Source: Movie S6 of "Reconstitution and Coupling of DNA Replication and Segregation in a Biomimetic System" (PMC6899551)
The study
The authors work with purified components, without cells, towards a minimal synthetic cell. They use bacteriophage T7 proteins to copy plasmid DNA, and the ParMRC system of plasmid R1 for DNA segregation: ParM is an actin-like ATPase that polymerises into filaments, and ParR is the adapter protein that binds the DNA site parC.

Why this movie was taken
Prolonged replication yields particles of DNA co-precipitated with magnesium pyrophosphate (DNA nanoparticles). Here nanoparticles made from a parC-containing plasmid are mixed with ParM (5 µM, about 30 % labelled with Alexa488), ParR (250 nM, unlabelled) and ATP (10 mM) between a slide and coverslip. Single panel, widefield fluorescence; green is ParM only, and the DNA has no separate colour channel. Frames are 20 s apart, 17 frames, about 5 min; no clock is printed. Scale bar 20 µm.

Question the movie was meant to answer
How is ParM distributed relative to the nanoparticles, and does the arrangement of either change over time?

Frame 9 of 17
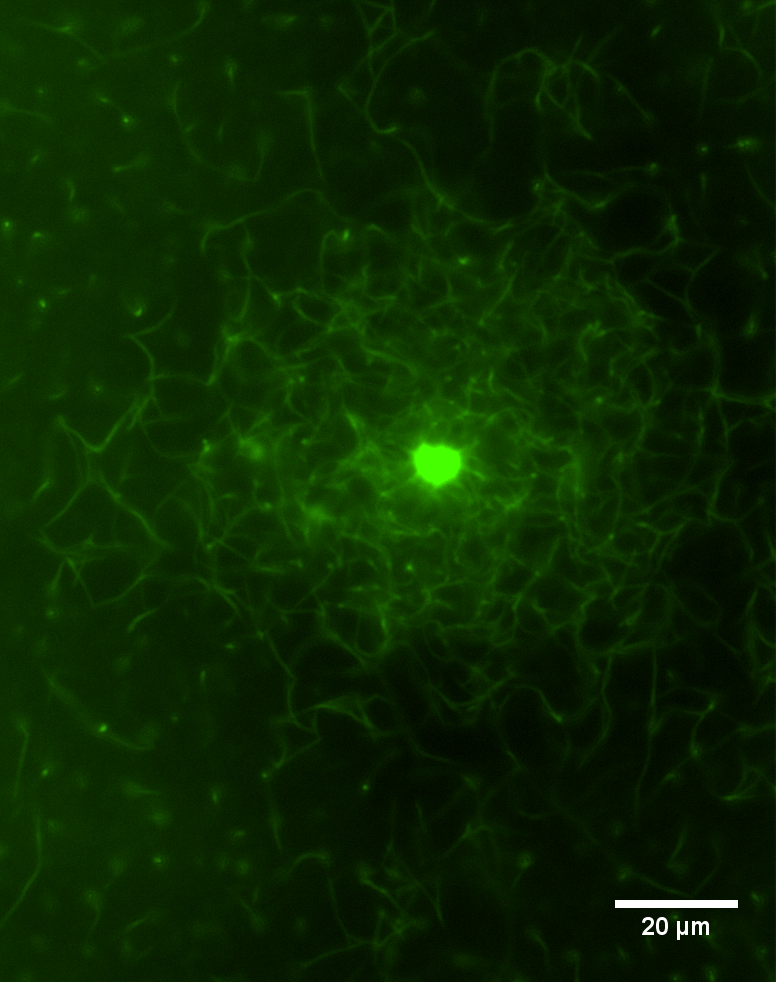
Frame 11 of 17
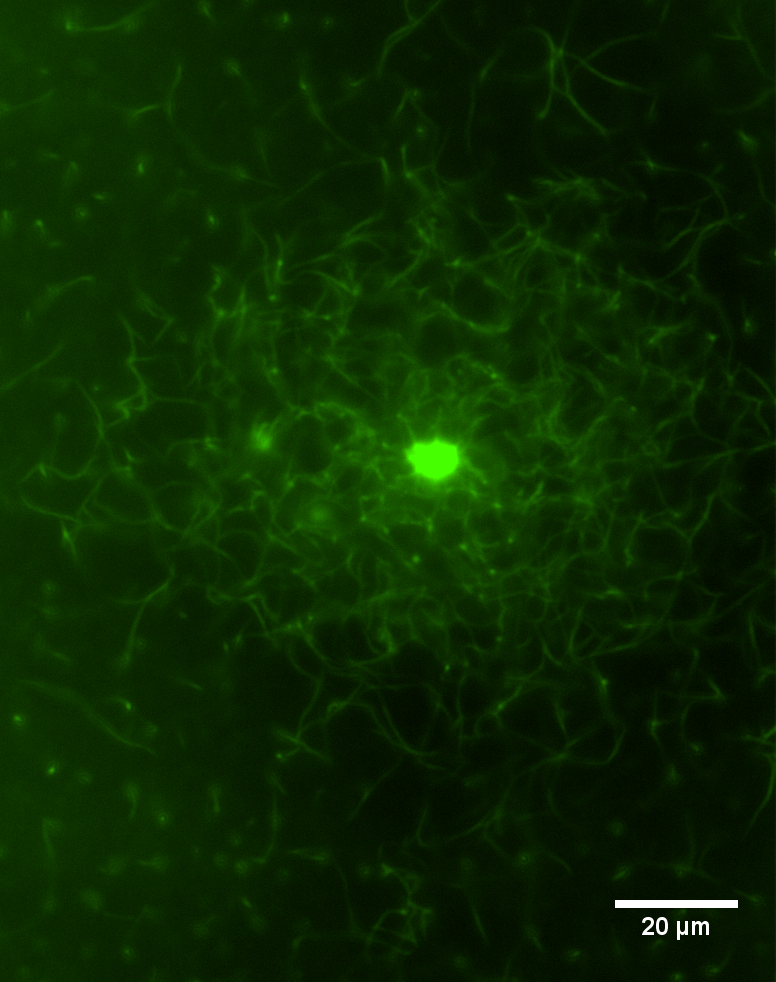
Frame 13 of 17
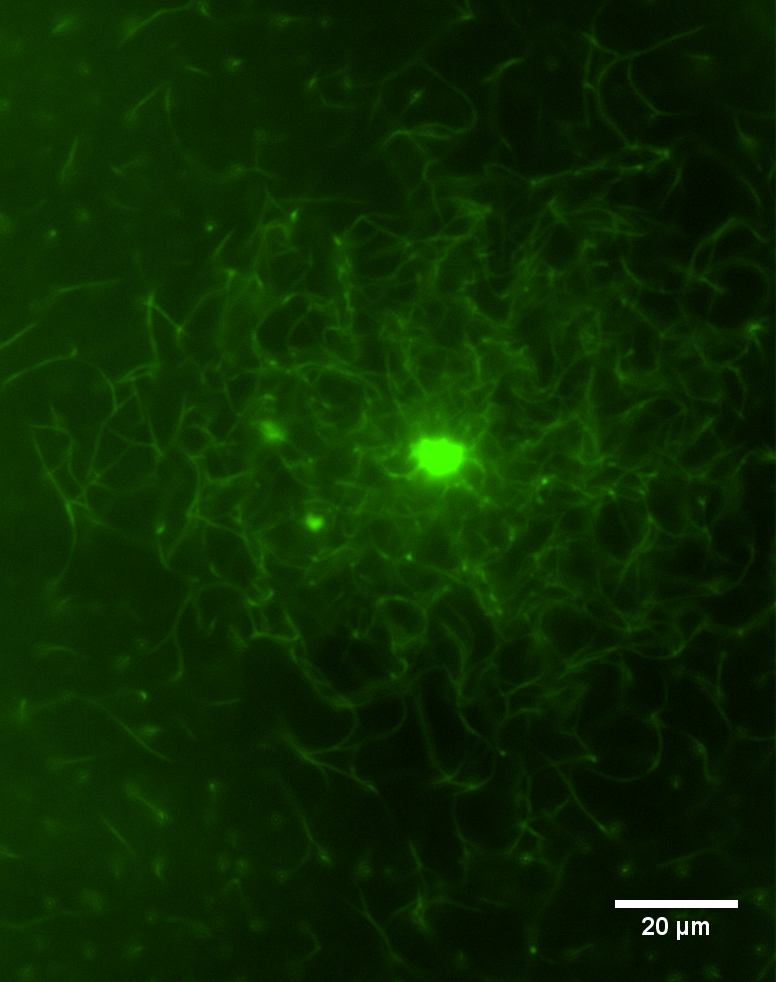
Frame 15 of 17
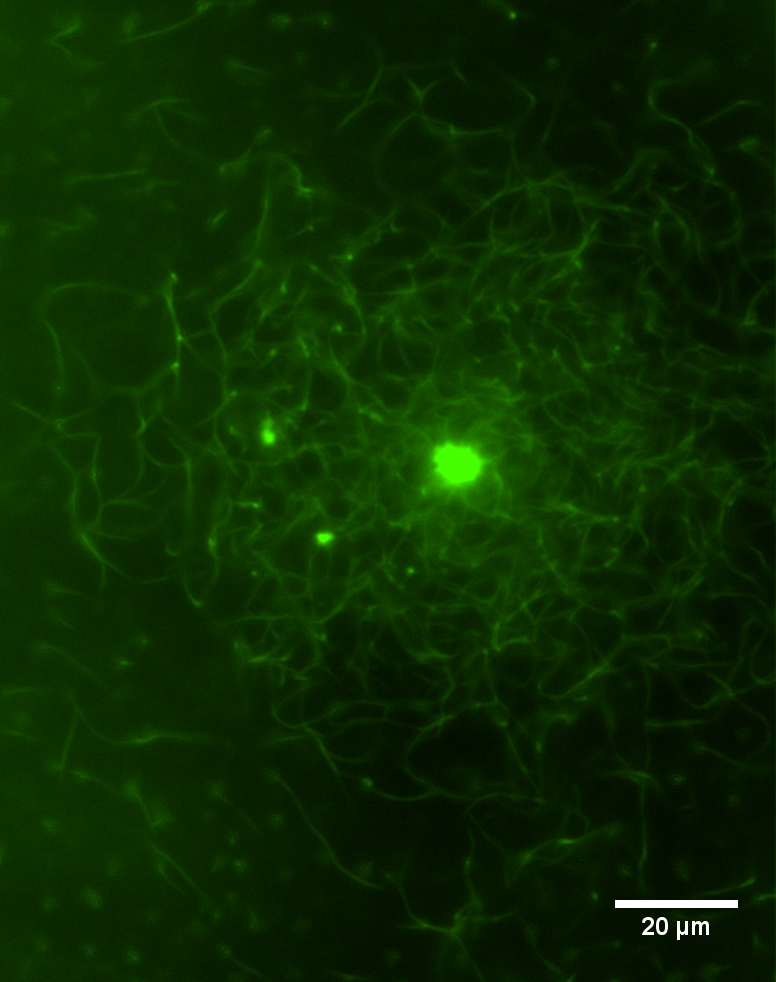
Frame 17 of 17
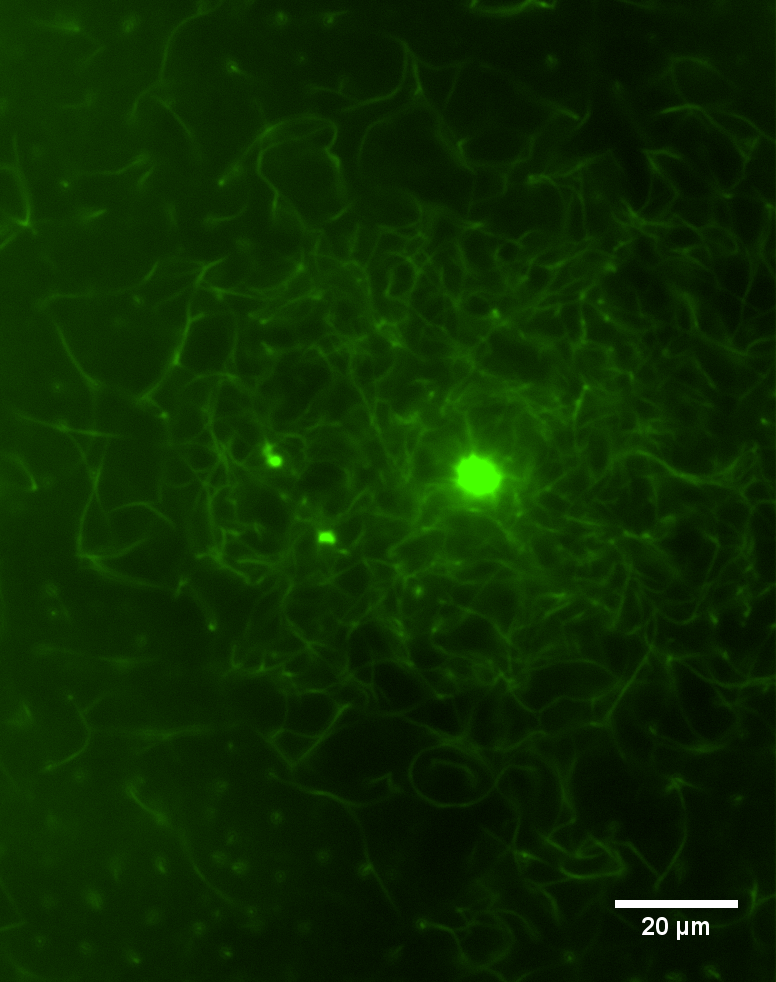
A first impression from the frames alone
The core lurches after a long pause, just as the plume collapses and the foci stop separating. Seen: the core keeps almost the same position from about frame 8 to 13. It then moves roughly 3 µm in each of two successive 20 s intervals (14 to 15 and 15 to 16), away from the first focus. Over the same frames the straight plume above the core gives way to arched fibres. The distance between the two foci, which had been rising to about 19 µm, falls to about 15 µm. A steady current or steady growth would not readily produce a pause followed by a lurch. Inference: the particle may be held by anchored, compressed ParM bundles until some buckle, detach or depolymerise and release stored force. If so, ParM may move DNA cargo in stick-slip steps. A sudden local flow is the main alternative.

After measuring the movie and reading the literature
Core's late jump is shared with its surroundings
The bright DNA particle rests and then jumps 2–3 µm per frame, but the filament mesh around it, and to a lesser degree loose filaments more than 50 µm away, move with it, so a movement of the surrounding fluid is more likely than a particle breaking free of its own filaments.

What could not be tested comes first. S6 has no tracer beads and no DNA channel, and contains one core and one pause. The cause of the jump is therefore inferred; what I measured is who moves with whom.

The core's behaviour is partly as described. It moves about 0.5 µm per frame from frame 8 to 14, then 2.4, 3.05 and 2.0 µm. But it moved 1.75–2.1 µm in each of three steps just before the pause. The two foci part to 18.9 µm at frame 15 and return to 15.3 µm, while both go on receding from the core. The plume has faded by frame 13, before the lurch. The events are close in time but not simultaneous.

The surroundings share the motion. Over 16 steps the mesh within 28 µm follows the core (r 0.94 and 0.96). Mobile filaments beyond 50 µm, in all four half-fields, also follow it (r 0.86 and 0.81), and still do with the lurch steps removed (0.78 and 0.82), above a shifted-time control (0.64 and 0.49). Displacement does not fall between 10 and 50 µm in the largest step, and eastern filaments start before the core. This meets most of the first reader's own criterion for refutation.

S7 and S8 (2 of 2 nanoparticle movies measured) show separate meshes jolting together, and the two movies share one step history (0.92 and 0.99). Their fields appear distinct. Only something sample-wide, such as fluid movement in the sealed drop, explains that.

Several results weaken a simple flow account. Beyond 50 µm the motion has only 0.3–0.4 of the core's amplitude and is stronger on the east. Left-edge specks hardly follow the core, and they are not fixed to the glass as I first said. West patches already tended rightward during the pause. The S7/S8 jolt is about a third as large, and S6 does not share its timing. A mesh that moves itself and drags fluid remains possible (18 %). I put flow at 70 %.

A remainder is left: the core lags the mesh in the pause and leads it by about 0.6 µm in two steps, unstable in the nearest ring. Release from strained bundles may contribute (7 %).

The paper reports the dispersing mesh (Fig. 6C) and bead shuttling (Fig. 3), not this lurch. The use of this result is a caution: nanoparticle tracks in these movies need the shared motion subtracted.

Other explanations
1. Mesh-wide movement made by ParM itself (uneven expansion or pushing by a neighbouring mesh, dragging nearby fluid): about 18 %. For: mesh expands throughout; motion fades beyond 50 µm and is stronger on one side. Against: it must reverse direction several times; in S7/S8 comparable jolts are synchronised between fields. Not excluded in S6: needs tracer beads.

2. Stick-slip of the core held by compressed bundles: about 7 % for a share in the residual, about 2 % for the whole lurch. For: lag then lead of core relative to mesh. Against: one pause only; outer mesh moves first; plume faded before; mesh accounts for 1.81 of 2.48 µm.

3. Core pushing or dragging the mesh: about 3 %. Against: in 15->16 displacement is 2.8, 1.95, 1.95, 2.4 µm in rings from 10 to 50 µm, no decay. For: it does fall beyond 50 µm.

4. Stage jump: about 1 %. Registration of the west strip gives 0 px in 14->15 and 1 px in 15->16 (control 7,4 recovered), though its correlation is low (0.38–0.41). I withdraw my earlier statement that specks are fixed: only 3–18 % of left-edge specks stay within about 1 px.

5. Focus or saturation artefact: about 1 % for the core (three thresholds agree within a few px at all steps and about 1 px from f8). Focus does change: F2 contrast rises 45 to 131, so foci distances are less safe.

Foci: F2 follows its local mesh in 13->15; F1 in 13->15 and both in 15->16, and F2 in 16->17, depart from it by 1 µm or more on one or both axes.

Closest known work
PMC6899551 (source, opened): ParM meshes pushing nanoparticles apart, single beads shuttled by spindles (Fig. 3). Nearest known. Left as new: only that core and mesh move together, a caution about measurement and not a mechanism.

PMC532387 (opened): simulated Listeria runs and pauses ended by breaking of strained links. Same idea as stick-slip; differs in nanometre scale, actin, and no shared motion of surroundings.

PMC11164925 and PMC4911067 (opened at search words only): ParMRC in artificial cells; pSK41 ParM filaments in E. coli. No cargo lurch in passages returned.

Garner 2007 and Campbell and Mullins 2007: not opened. Nine searches, no ParM stick-slip found.

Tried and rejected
Fixed left-edge specks as proof of a still stage: failed, they move; replaced by strip registration, whose correlation is low. Plume brightness: no fall. S6 against S7 history: no match. S7/S8 overlap: unmasked scores 0.82 and 0.67, the latter beside the scale bars; masked 0.40, with control range touching it at 0.36, so small overlap is not strictly excluded. West far fraction in the lurch: little above its own pause level. Uniform current: rejected, motion fades beyond 50 µm.

